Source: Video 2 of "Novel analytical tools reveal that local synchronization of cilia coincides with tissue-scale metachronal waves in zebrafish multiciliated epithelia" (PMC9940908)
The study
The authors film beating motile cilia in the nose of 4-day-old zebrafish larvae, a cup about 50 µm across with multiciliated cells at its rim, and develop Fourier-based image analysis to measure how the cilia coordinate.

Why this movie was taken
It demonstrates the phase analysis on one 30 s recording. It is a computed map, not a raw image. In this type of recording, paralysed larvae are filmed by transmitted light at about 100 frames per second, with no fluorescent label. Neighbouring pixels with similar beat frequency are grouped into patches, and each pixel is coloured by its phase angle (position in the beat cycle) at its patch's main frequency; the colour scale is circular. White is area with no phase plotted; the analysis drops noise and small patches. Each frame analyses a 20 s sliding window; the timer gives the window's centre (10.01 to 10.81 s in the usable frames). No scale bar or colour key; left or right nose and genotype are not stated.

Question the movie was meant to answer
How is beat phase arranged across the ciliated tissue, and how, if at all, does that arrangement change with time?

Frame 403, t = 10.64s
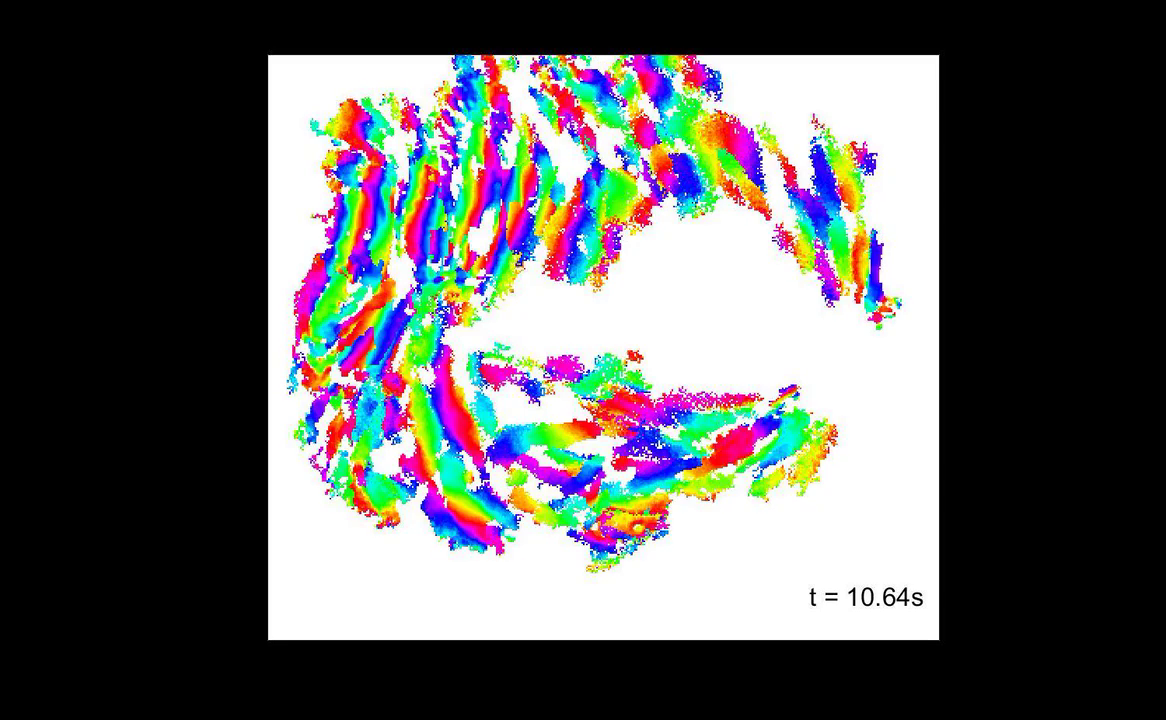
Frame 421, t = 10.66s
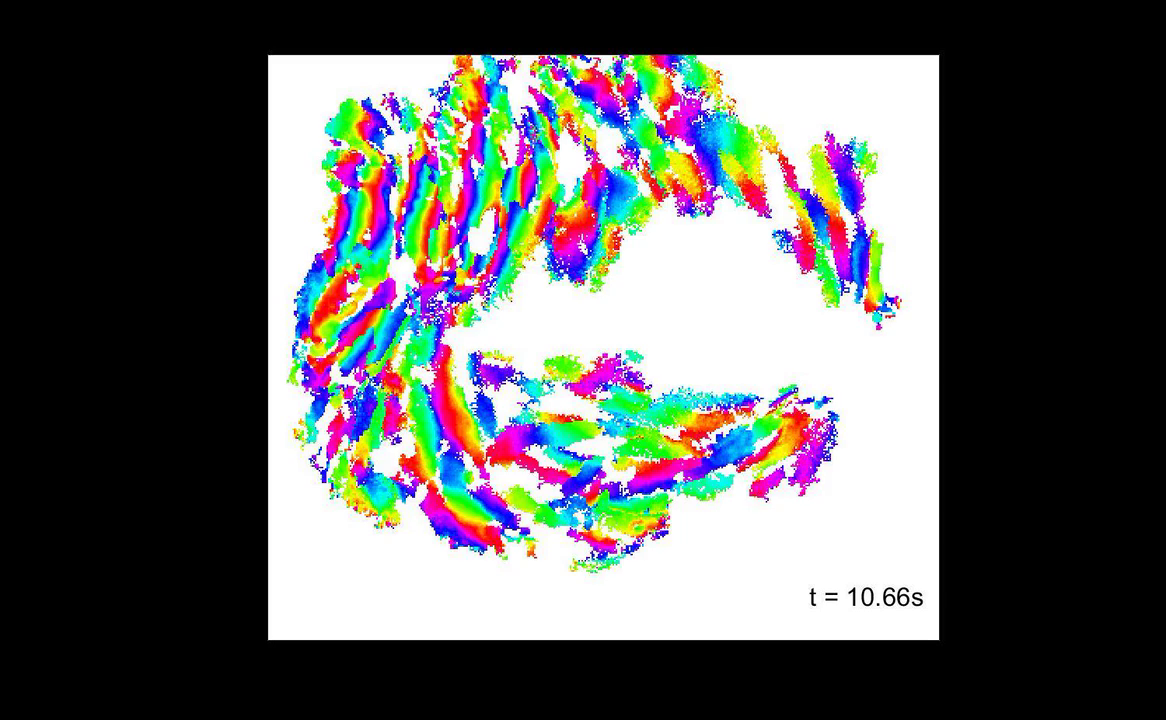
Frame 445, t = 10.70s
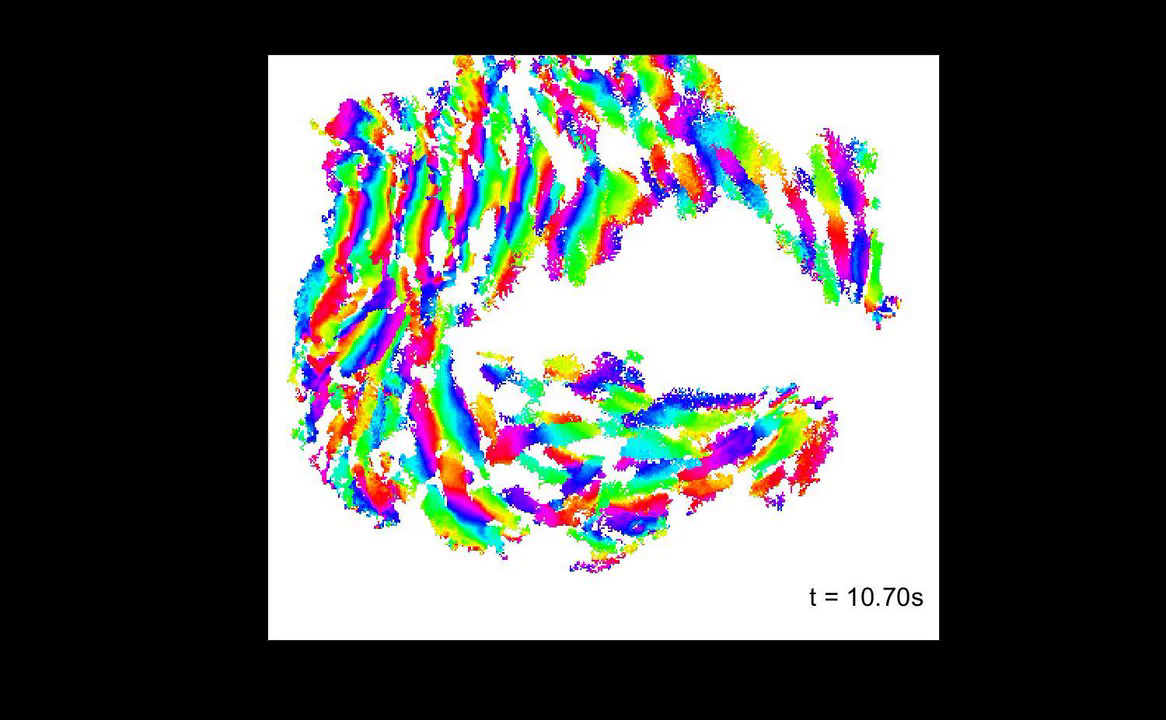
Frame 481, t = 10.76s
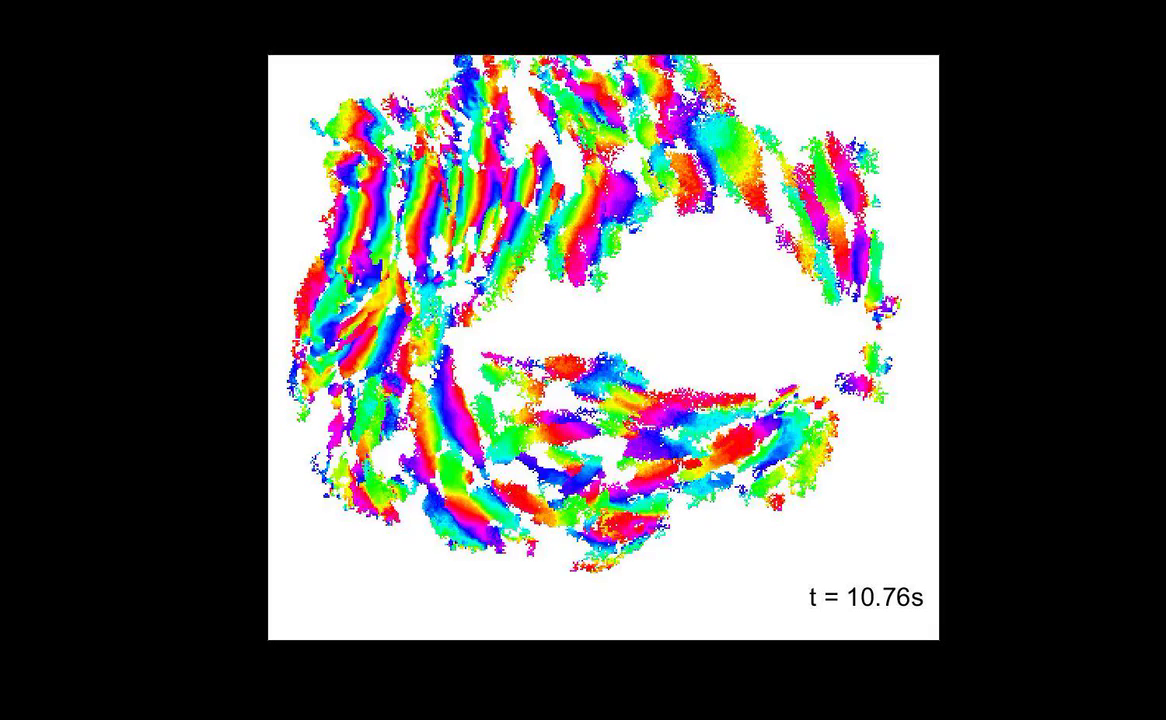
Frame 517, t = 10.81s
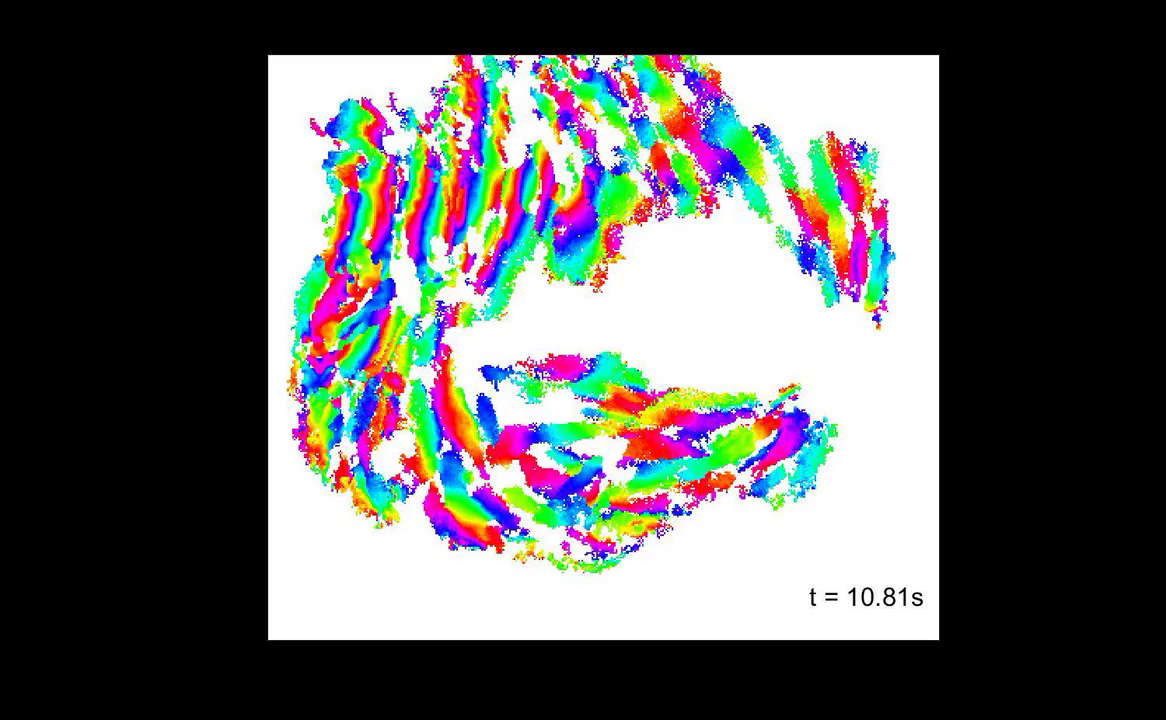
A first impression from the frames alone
One small group of cilia switches between two recoverable phase layouts, as if two waves with different directions coexist. Frames: the lobe has steep bands parallel to the flank through about 10.64 s. At 10.66-10.69 s it has a gradient from its upper part toward its inner margin. Steep bands return from 10.70 s to about 10.79 s, and the gradient is back at 10.81 s in nearly its earlier form. Established: 20 s windows shifted by about 10 ms share nearly all their data, so cilia cannot have rearranged between maps. Inference: two spectral components of near-equal strength are always present, each with its own phase gradient. The same cilia could alternate between two wave modes during the 20 s, or two overlapping cell groups could beat at different frequencies and orientations. The first would be metachronal bistability, which a one-peak-per-patch map hides except where the peaks tie.

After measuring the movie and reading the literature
Cilia wave flip follows the frequency being mapped
One small patch of cilia appears to flip between two wave patterns, but all nine maps with the second pattern draw the patch in step with its neighbour's frequency, so the flip most likely comes from how the software chooses a frequency and not from cilia changing their wave.

The deciding tests cannot be run from this video: the lobe's spectrum, each map's patch outlines, and short time windows. What follows is what the maps alone show.

The observation holds. In a lobe on the inner upper flank, steep bands (about -161 deg, 59-70 px) give way to a longer, rotated gradient (about -125 deg, 99-109 px) in maps 69-73, return in 74-83, and the gradient is back in 84-86 at 0.97 similarity. It had also appeared in one earlier map, 63. The steep state is a varying family, so two layouts is a simplification.

Two wave modes in the same cilia is not supported. In a sliding Fourier map, the rate at which a patch's colour rotates reveals the frequency at which it is drawn. At 3 of 3 late switches the lobe jumps while the neighbour on its right, upR, rotates on without a jump. In 9 of 9 gradient maps the lobe-to-upR offset is the same within 0.005 cycles, although the lobe slips between them: 0.041 cycles per map in steep maps 65-68, 0.006 in 74-83. So in the gradient maps the lobe is drawn at upR's frequency, most simply because both fall in one patch, which was the first reader's own refuting condition. Methods make this plausible: connected pixels in the same half-hertz bin are grouped and one FFT angle is read at the group's main frequency. Return of an old layout is expected because windows share most of their data; a simulated single wave matches itself at 0.99-1.00.

Three measurements limit this reading. Steep maps 39-45 are nearly locked to upR as well, at another frequency, so merging is not sufficient for the gradient. The gradient has the neighbour's spacing but its direction is hardly closer to the neighbour's than the steep one (13-15 against 17-25 deg). Video 3 links patch-size change to direction change in only 2 of 4 fish. Chance differences between bins give this rotation and lengthening in at most 0.5% of simulated cases, but that null is narrow and ignores that the lobe was picked out, so chance remains possible.

Seen: the layout changes with the frequency at which this one lobe is drawn. Inferred: the patch merge. Untested: why the layout at that frequency is longer and rotated. A real second component at the border of two frequency groups, as in Volvox, stays possible. Strict layout return was found in 4 of 55 tiles, two of them this lobe, so nothing is claimed for the tissue at large. The value is a caution for reading patch-wise phase maps.

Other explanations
1. Two wave modes held by the same cilia (metachronal bistability): ~4%. For: two distinct recoverable gradients. Against: the lobe's analysis frequency changes at each late switch; recovery is forced by shared data; a 20 s spectrum cannot show switching in time.
2. Two real components in the lobe (overlapping cells, or border cilia partly following the neighbour): ~15%. It can hold together with frequency selection. For: the gradient is smooth, covers the lobe and has the neighbour's spacing. Against: nothing shows that this component is comparable in power to the lobe's own; direction does not match clearly; nearly locked maps 39-45 lack it. Untested without the spectrum.
3. One broadband wave whose layout differs by chance between Fourier bins (an analysis effect too, with or without merging): ~25%. For: the steep family varies widely without the gradient, and simulated bins differ (similarity minima 0.02-0.69). Against: in the size-matched null a rotation >=30 deg with >=1.5x spacing occurs in <=0.5% of bins. But that null is probably too narrow: maps 14-15 reach -143 to -152 deg and 114 px, it omits edges and neighbours, and no correction was made for this lobe having been picked out of the whole map. It does not exclude chance.
4. Compression or splicing: <1%. Clean 6-frame repeats, coherence 0.95-0.99 within blocks.

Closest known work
PMC9940908 (source, opened): same method and the caveat on phases at different frequencies; does not describe this switch. PMC4528573 (Volvox, opened at passages), nearest result: oscillators between two phase-locked groups combine both frequencies and give a double spectral peak, with recurrent phase defects. Same: tissue beside a neighbour of another frequency. Different: time-resolved flow data and real phase slips; here only 20 s spectra. PMC10556628 (opened at passages): model cilia settling in domains with different wave vectors; theory, domains separated in space. PMC7616080 (abstract only): ptx1 Chlamydomonas flagella switch between two synchronisation states of different frequency; two flagella, no carpet. Left as new: only a worked example that the drawn phase layout of a patch depends on the frequency assigned to it.

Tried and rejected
(a) One noisy wave with chance bin differences: gives layout differences and recovery, but not the measured rotation plus longer spacing in the null used; kept as a rival because the null is narrow. (b) A first tile scan gave jump-and-recover in 26 of 48 tiles; rejected, tiles spanning two patches slip in and out of register. The strict version gives 4 of 55. (c) Advance to Hz: at the displayed 0.0093 s/map, 0.42 cycles/map would be about 45 Hz, against mostly 23-28 Hz in Fig 4B and the response histograms. A 6-camera-frame step would fit, so the timer may understate the step; the bin-spacing test did not confirm it. Values are left in cycles per map. (d) Video 3 as a test of merging: 2 of 4 fish. (e) 'Gradient if and only if at the neighbour's frequency': dropped, because steep maps 39-45 are nearly locked as well. (f) 'The lobe copies the neighbour's wave': narrowed to spacing.

